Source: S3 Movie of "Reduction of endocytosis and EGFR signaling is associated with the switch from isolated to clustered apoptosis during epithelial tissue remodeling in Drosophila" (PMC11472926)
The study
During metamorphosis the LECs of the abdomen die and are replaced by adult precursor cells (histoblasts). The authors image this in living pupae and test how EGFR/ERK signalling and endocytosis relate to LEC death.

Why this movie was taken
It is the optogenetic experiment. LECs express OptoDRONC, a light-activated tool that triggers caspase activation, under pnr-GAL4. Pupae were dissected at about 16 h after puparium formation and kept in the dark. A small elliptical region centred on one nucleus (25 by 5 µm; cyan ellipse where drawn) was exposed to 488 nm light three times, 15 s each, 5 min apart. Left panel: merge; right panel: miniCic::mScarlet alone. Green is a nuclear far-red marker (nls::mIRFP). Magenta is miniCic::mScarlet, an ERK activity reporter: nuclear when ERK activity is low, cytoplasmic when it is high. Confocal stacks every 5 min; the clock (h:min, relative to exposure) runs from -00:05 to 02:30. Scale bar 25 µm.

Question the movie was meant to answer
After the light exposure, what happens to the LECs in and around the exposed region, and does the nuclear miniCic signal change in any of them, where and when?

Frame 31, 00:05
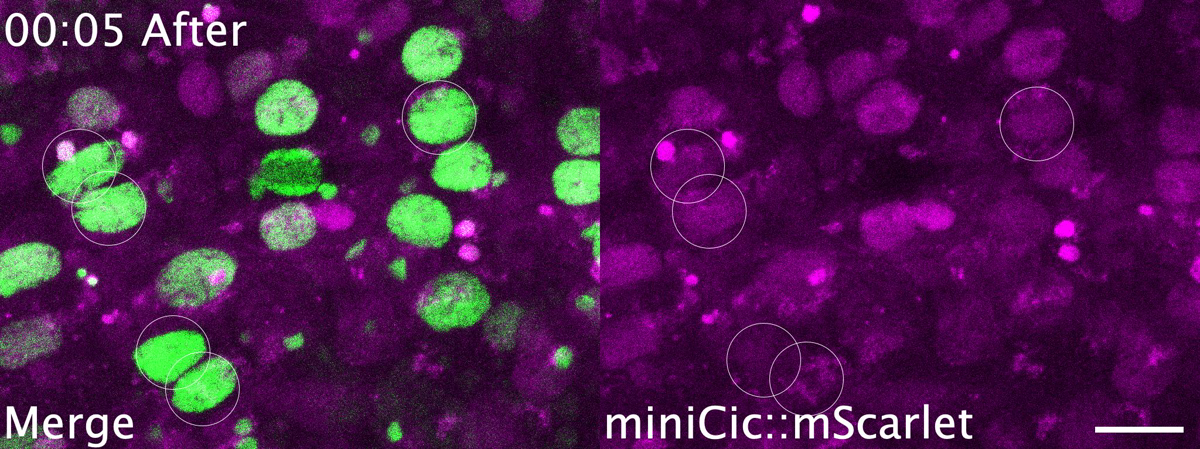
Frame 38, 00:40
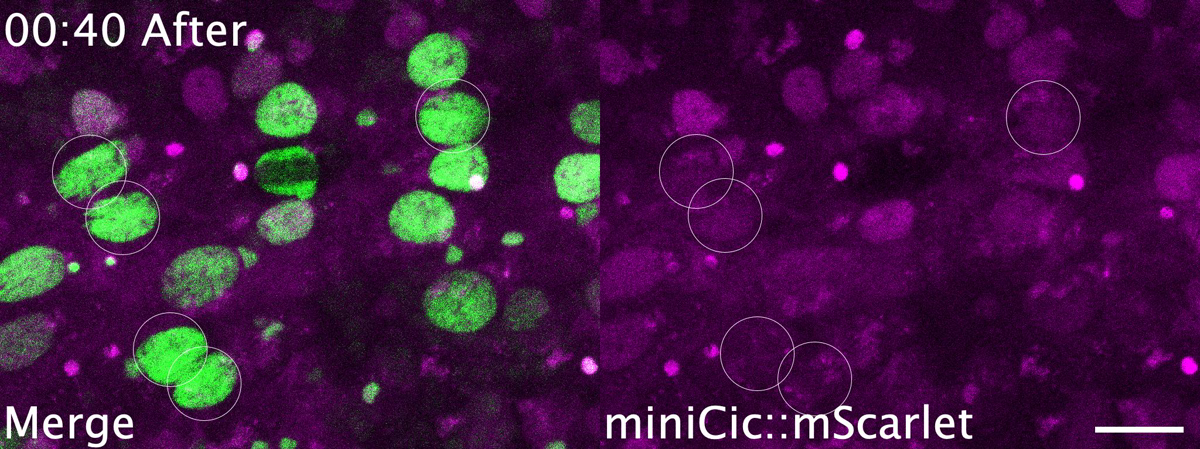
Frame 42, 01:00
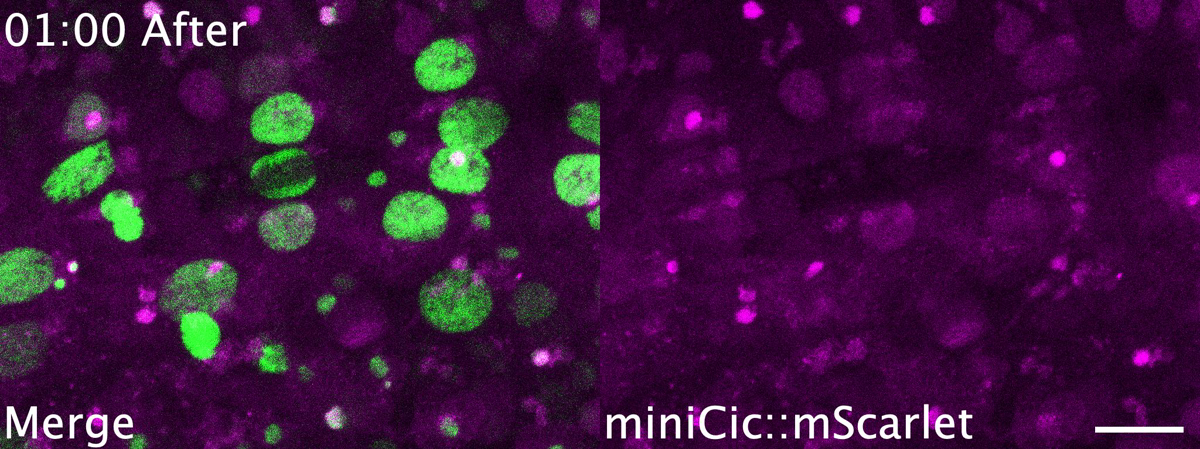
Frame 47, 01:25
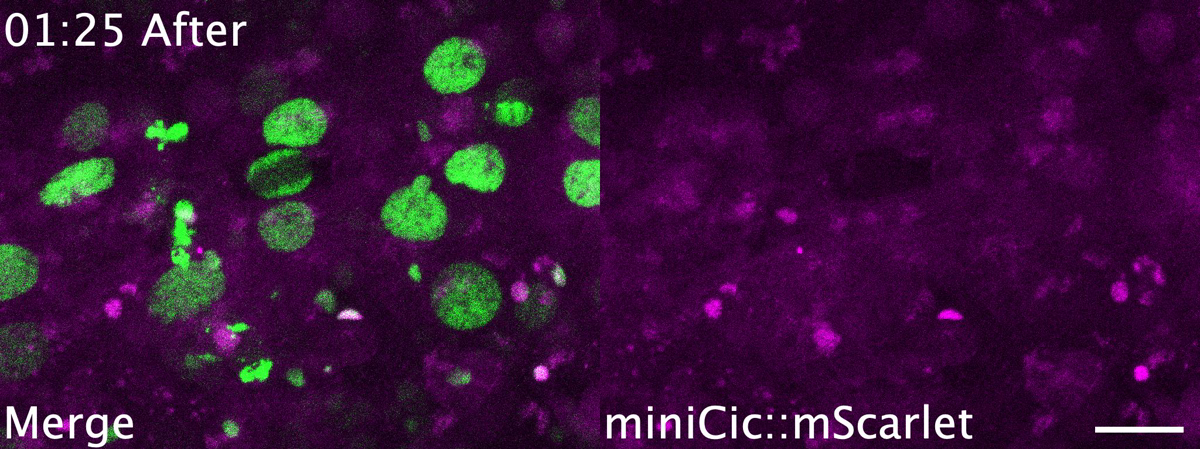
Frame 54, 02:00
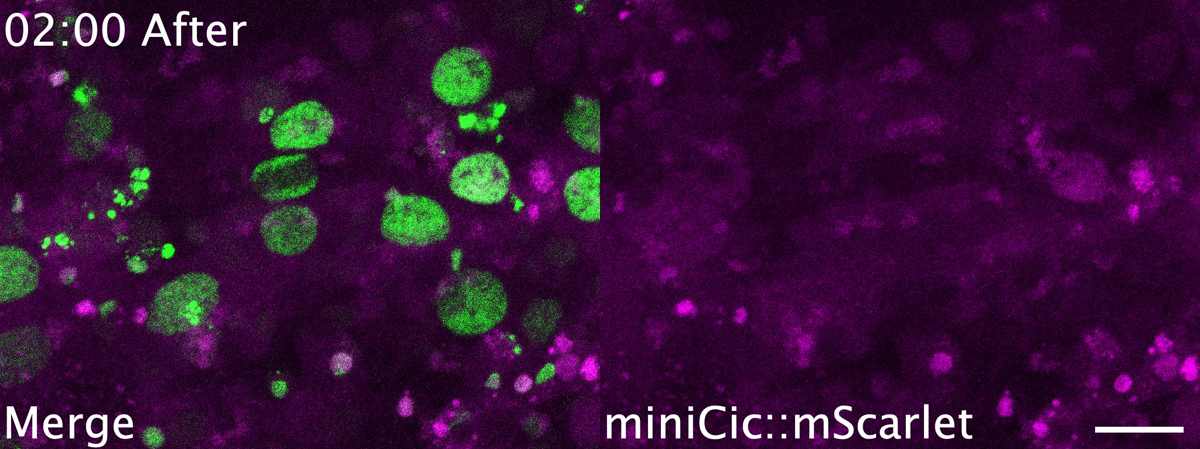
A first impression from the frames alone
The ERK rise starts before any nucleus condenses and becomes field-wide. Seen: nuclear miniCic is falling by 00:40, while the first nuclear indentation is at 00:55, and nearly all survivors have lost nuclear enrichment by 01:25. Established: in other epithelia, dying cells trigger ERK activity in their neighbours. Inference: the sender acts before nuclear condensation, through early shedding of ligand, early apical constriction, or several overlapping senders. A near-simultaneous field response could also be a systemic or light-evoked pulse that does not come from the deaths.

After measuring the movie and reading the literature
Neighbours respond before dying cells visibly break up
After light switches on a cell-death enzyme in fly skin cells, a survival-linked signal has already risen in 5 of 10 tracked surviving cells about 10 minutes before the first dying nucleus shrinks and in all 10 half an hour later; the paper already plots this early rise as an average.

Dying cells in an epithelium can raise ERK activity in their neighbours. I asked whether, in this optogenetic pupa, survivors respond before any dying nucleus collapses, and whether the response fills the field.

What could not be tested comes first. No caspase sensor, EGFR block or single induced death exists for OptoDRONC pupae, so the sender is inferred. The one spatial test went against a local sender: response time was unrelated to distance from the nearest doomed cell (rho 0.22, p = 0.54). Simulation shows this would usually catch a slow wave (1 um/min, power 0.93) but not a fast one (4 um/min, 0.16).

What is seen: the nuclear-to-perinuclear miniCic ratio stays flat for about 30 minutes, then falls to 0.88 of baseline at 00:50 and 0.65 at 01:25, and later recovers. The first nucleus shrinks between 00:50 and 00:55, though another doomed nucleus dims from about 00:40. A lasting 15% drop occurs before 00:55 in 5 of 10 survivors against 1 of 16 control nuclei, and by 01:25 in 10 of 10 against 3 of 16. Against this, the mean early slope does not differ from control (p = 0.20), and a stricter 25% rule finds only 2 of 10 early. The exposed cell's upper row-mate is early, the lower one late.

Light alone is unlikely: the S4 mean stays at 0.98. Two nuclei with little or no driver marker respond too, which speaks against sublethal OptoDRONC inside each survivor if they are epidermal cells lacking the tool. In one natural death in S1, 5 of 5 neighbours fall before the primary nucleus breaks.

The paper largely explains this. Its caspase signal climbs over about 90 minutes, nuclear breakdown takes the last 10, and neighbours respond at -50 to -20 min (S2 Fig, Fig 4F). Condensation is a late marker, so a lead is expected. The text states a lead of about 60 min in natural deaths, and Fig 5D plots induced survivors falling before the death window. s015 adds nothing on this experiment.

What is left is small: per-cell timing, no detectable distance order, and two low-marker responders, where the Discussion says pulses stay with adjacent cells. All of it comes from one pupa with overlapping deaths.

Verdict: the observation holds for half the survivors early and all of them later; the early-sender reading is partly supported and already in the source paper.

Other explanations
1. Cell-autonomous sublethal OptoDRONC activity in every expressing cell, about 18%. For: deaths occur outside the strip, doomed cells fall at 35-50 min, no distance dependence. Against: 2 of 2 trackable low-marker nuclei respond too, but their identity as OptoDRONC-free epidermal cells is assumed; onset does not track marker brightness (rho 0.05, p=0.89); 5 of 5 natural neighbours behave alike without the tool.
2. Systemic pulse in this pupa not sent by the deaths, about 10%. For: field-wide by 01:25, no distance order. Against: response times spread over 40-80 min, left side first (4 of 4 left cells by 60 min).
3. Direct light effect or phototoxicity, about 3%. Against: same exposure in S4 leaves the mean at 0.98.
4. Bleaching, focus or segmentation as the main cause, about 4%. Raw nuclear miniCic falls from the first frames in both movies, but N/C does not, and it recovers late. It can add false early calls in single cells (1-2 of 16 controls).

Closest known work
PMC11472926 (source; opened) is nearest: same pre-breakdown lead in natural deaths (Fig 4F, S2D) and in the average of induced ones (Fig 5D). Left as new: only per-cell timing, absence of a detectable distance order, and two low-marker responders, all in one pupa.
PMC9499537 (opened at passages): human colon monolayers; an ERK wave spreads radially from an extruding apoptotic cell. Same link; differs in a clear distance-ordered wave.
PMC11308913 (opened at passages): MCF10A apoptosis-induced ERK waves through MMP and EGFR; same link, other tissue.
PMC9233712 (opened at passages): optoDronc in the pupal notum; constriction with microtubule loss, an early mechanical step, no ERK readout in the passages read.
Valon 2021 and Gagliardi 2021 were seen only as citations.

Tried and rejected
First tracker returned no output, replaced. Bootstrap intervals collapsed to a point, refitted by grid. Onset against distance to doomed cells, strip and marker brightness: none related. My earlier statement that doomed cells fall first is withdrawn: 35-50 min against 40-45 min in five survivors. Early slope against control not significant (p=0.20); 25% rule not significant before 00:55. Exposed nucleus not scorable because its miniCic is bleached; D_b1 and D_b2 start with N/C about 1.1-1.2, too low to score; objects m3 and pgR tracked unreliably. S2 viewed only. Searches did not return the notum and MCF10A primary papers.

